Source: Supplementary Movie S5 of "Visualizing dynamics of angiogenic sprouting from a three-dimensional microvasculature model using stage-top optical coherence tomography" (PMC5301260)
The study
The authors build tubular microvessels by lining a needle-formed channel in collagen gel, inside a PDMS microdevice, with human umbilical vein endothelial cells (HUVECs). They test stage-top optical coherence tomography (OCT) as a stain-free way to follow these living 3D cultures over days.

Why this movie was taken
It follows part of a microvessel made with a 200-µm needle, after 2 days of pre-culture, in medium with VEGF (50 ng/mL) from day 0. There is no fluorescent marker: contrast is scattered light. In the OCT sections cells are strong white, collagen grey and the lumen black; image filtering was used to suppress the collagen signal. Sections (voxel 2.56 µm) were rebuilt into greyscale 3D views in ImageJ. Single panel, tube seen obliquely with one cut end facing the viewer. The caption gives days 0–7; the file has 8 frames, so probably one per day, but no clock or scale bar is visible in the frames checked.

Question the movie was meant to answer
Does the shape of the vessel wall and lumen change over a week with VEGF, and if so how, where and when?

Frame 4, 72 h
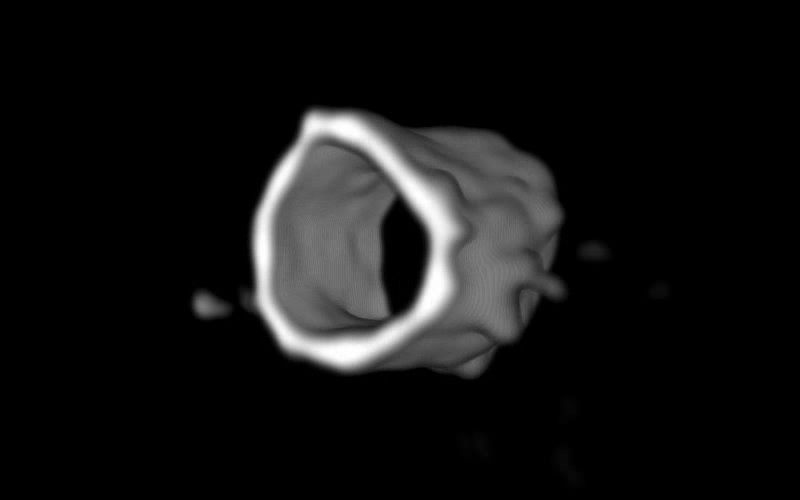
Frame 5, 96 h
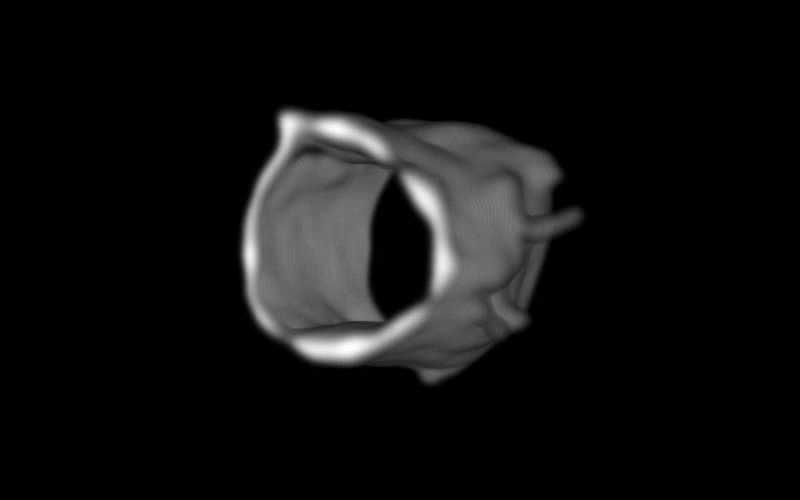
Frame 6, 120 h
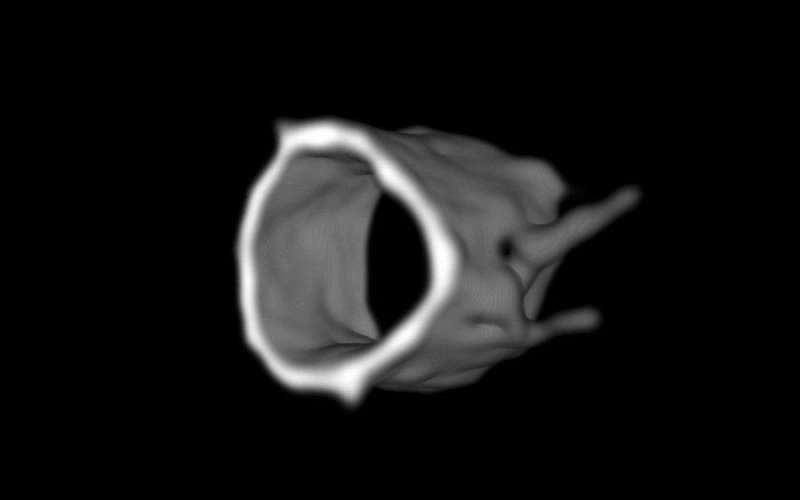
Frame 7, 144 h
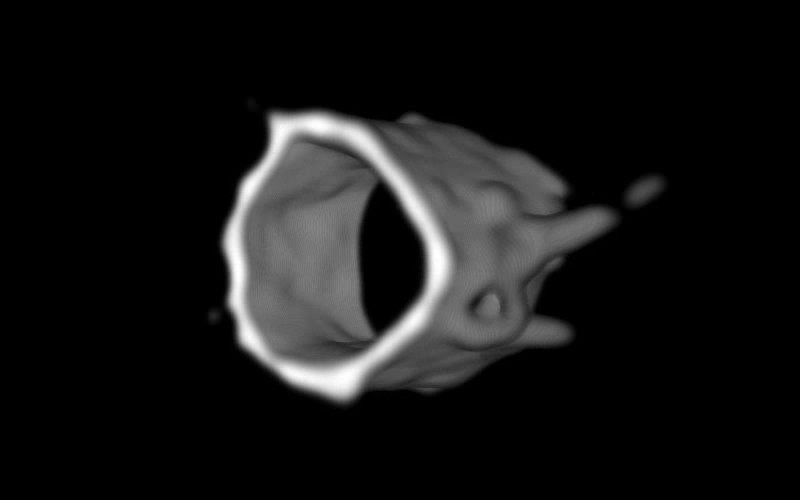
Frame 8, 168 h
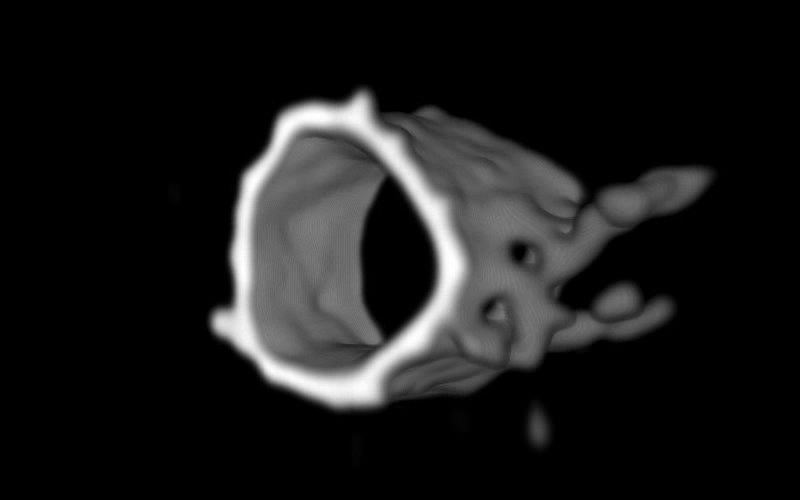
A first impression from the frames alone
Rimmed pits recur at nearly fixed wall sites beside the sprout roots, one closing and reopening. Frames: a dark pit lies beside the upper root at 120 h, is only a shallow shadow at 144 h, and is deep again at almost the same place at 168 h. A second rimmed pit appears lower at 144 h and keeps its place at 168 h. Both pits show a paler patch inside at 168 h. Stable positions despite overall widening argue against random surface noise. Inference: they may be sprout mouths, reversible junctional openings, or gel trapped when neighbouring sprout bases fuse into loops. A speculative alternative is an intussusception-like pillar crossing the wall. The luminal face of this flank is hidden, so depth is unknown.

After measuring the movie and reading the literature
Small holes in the wall beside vessel sprouts
In one lab-grown vessel given VEGF, three cell-sized holes appeared in the computed 3D wall beside growing sprouts, one of them missing for a day in between, but the black-and-white conversion behind the picture cannot tell a true opening from a thin or forked stretch of wall.

What is missing comes first. The original sections at each pit, a change of threshold on one volume, and any tracer or junction stain are not available. What the pits are therefore remains untested.

That they exist in the rendering is clear. On the flank of one VEGF-treated vessel that sends out two long sprouts, two pits lie near the sprout roots. The upper is almost black on day 5, has no enclosed floor on day 6, and is black again on day 7 close by. The lower begins as a slit on day 5, is a rimmed pit on day 6 and remains on day 7. So one pit of two closes and reopens, once.

Movie S1 contains the same patch, with the same sprouts and pits and the same absence on day 6. Movie S3 turns that vessel on day 7. These are new renderings, probably of the same scans. They argue against a display accident but are not biological repeats. S1 also shows a third pit beside an end sprout, on days 4 to 6 and not on day 7. The one other vessel with a movie has none.

The upper pit is black in the cropped segment, yet bright-centred in the long vessel. The likely reading is that one looks through the wall and across the lumen. This is inference, since the views differ.

A hole in the rendering is not yet a hole in the vessel. Scans were filtered and made binary, so gel, lumen and faint cells all become empty. The raw wall near the sprout is thin and patchy, and a 300-um vessel shows a passing hole with no sprout.

I first thought pits recur in place more than chance. A stricter test on compact holes does not support this: at most 1 match in 4 to 7 holes, p = 0.13 or more. Only wall relief in general, creases and sprouts included, persists from one day to the next. The test is weak, but the claim of special, lasting sites now rests on the named pits alone.

I favour a faint or thin wall dropping below threshold. For the lower pit, a loop of joined sprout bases round gel is a serious rival: the day-7 section shows a forked wall with septum and pocket, and merging sprouts make loops in zebrafish. Nothing supports a pillar. The paper shows the pits in Fig. 3A without comment; brightfield Fig. 2 and Fig. S2 cannot resolve them.

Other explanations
1) Neighbouring sprout bases or folds join into a loop around trapped gel (about 30%; best for the lower pit, 1 of 2). For: slit with lip on day 5, ring on day 6, still there on day 7; the day-7 raw section shows a forked wall, a septum, a side pocket and a grey gel-like patch. Against: the section's position is not marked, so it cannot be tied to a pit. 2) Real reversible opening in the endothelium (about 10%). For: probable through-hole in the mask; on day 6 the lower and end pits are present while the upper is absent, against one global threshold change. Against: one event, one scan a day, S1 and S5 probably one acquisition, no stain. 3) Sprout mouths (about 3%): a mouth opens inward, the pits open outward beside the roots. 4) Intussusceptive pillar (about 2%): no tissue column crosses the lumen in the published sections. 5) Shading or compression alone: unlikely, three renderings at different angles agree for the two named pits.

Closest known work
PMC5301260 (source, opened): pits visible in Fig. 3A, not described. Nearest other paper opened: PMC10706262 (passages), zebrafish caudal vein plexus: sprouts merge into small loops, lumen expansion turns them into pillars and meshes, without needing flow. Same: loops formed by merging sprouts. Differs: in vivo, fluorescent endothelium, crossing a lumen; here only a hole in a thresholded host-vessel wall. Not opened: PMC6026200 (sprouting plus intussusception in that plexus), PMC8184799 (lumen opening in sprouts in gels), PMC12874037 (label-free optical tomography of vessel-on-chip). Searches returned no title or abstract opening describing such pits. What is left as new is small: two pits by sprout roots in one OCT-imaged vessel, one absent for a day.

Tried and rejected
Withdrawn: my earlier claim that pits in the long vessel recur in place more than chance. Restricted to compact dark holes, the test is not significant; it has few holes (4-9 per frame, days 3-7) and little power. It also misses the upper pit itself in S1, whose centre looks bright, so it is no clean test of that pit. The first version also gave 0% from day 4 to 5 without registration; allowing a shift gives 4/19. Basin matching at the named S1 sites was weak: it returns a faint basin near the upper site on day 6 and near the end site on day 7, so those closures rest on pixel values and pictures. Shading alone: rejected for the upper pit. Global threshold change for the day-6 closure: unlikely. Viewing the luminal face in S3: not possible at this depth.

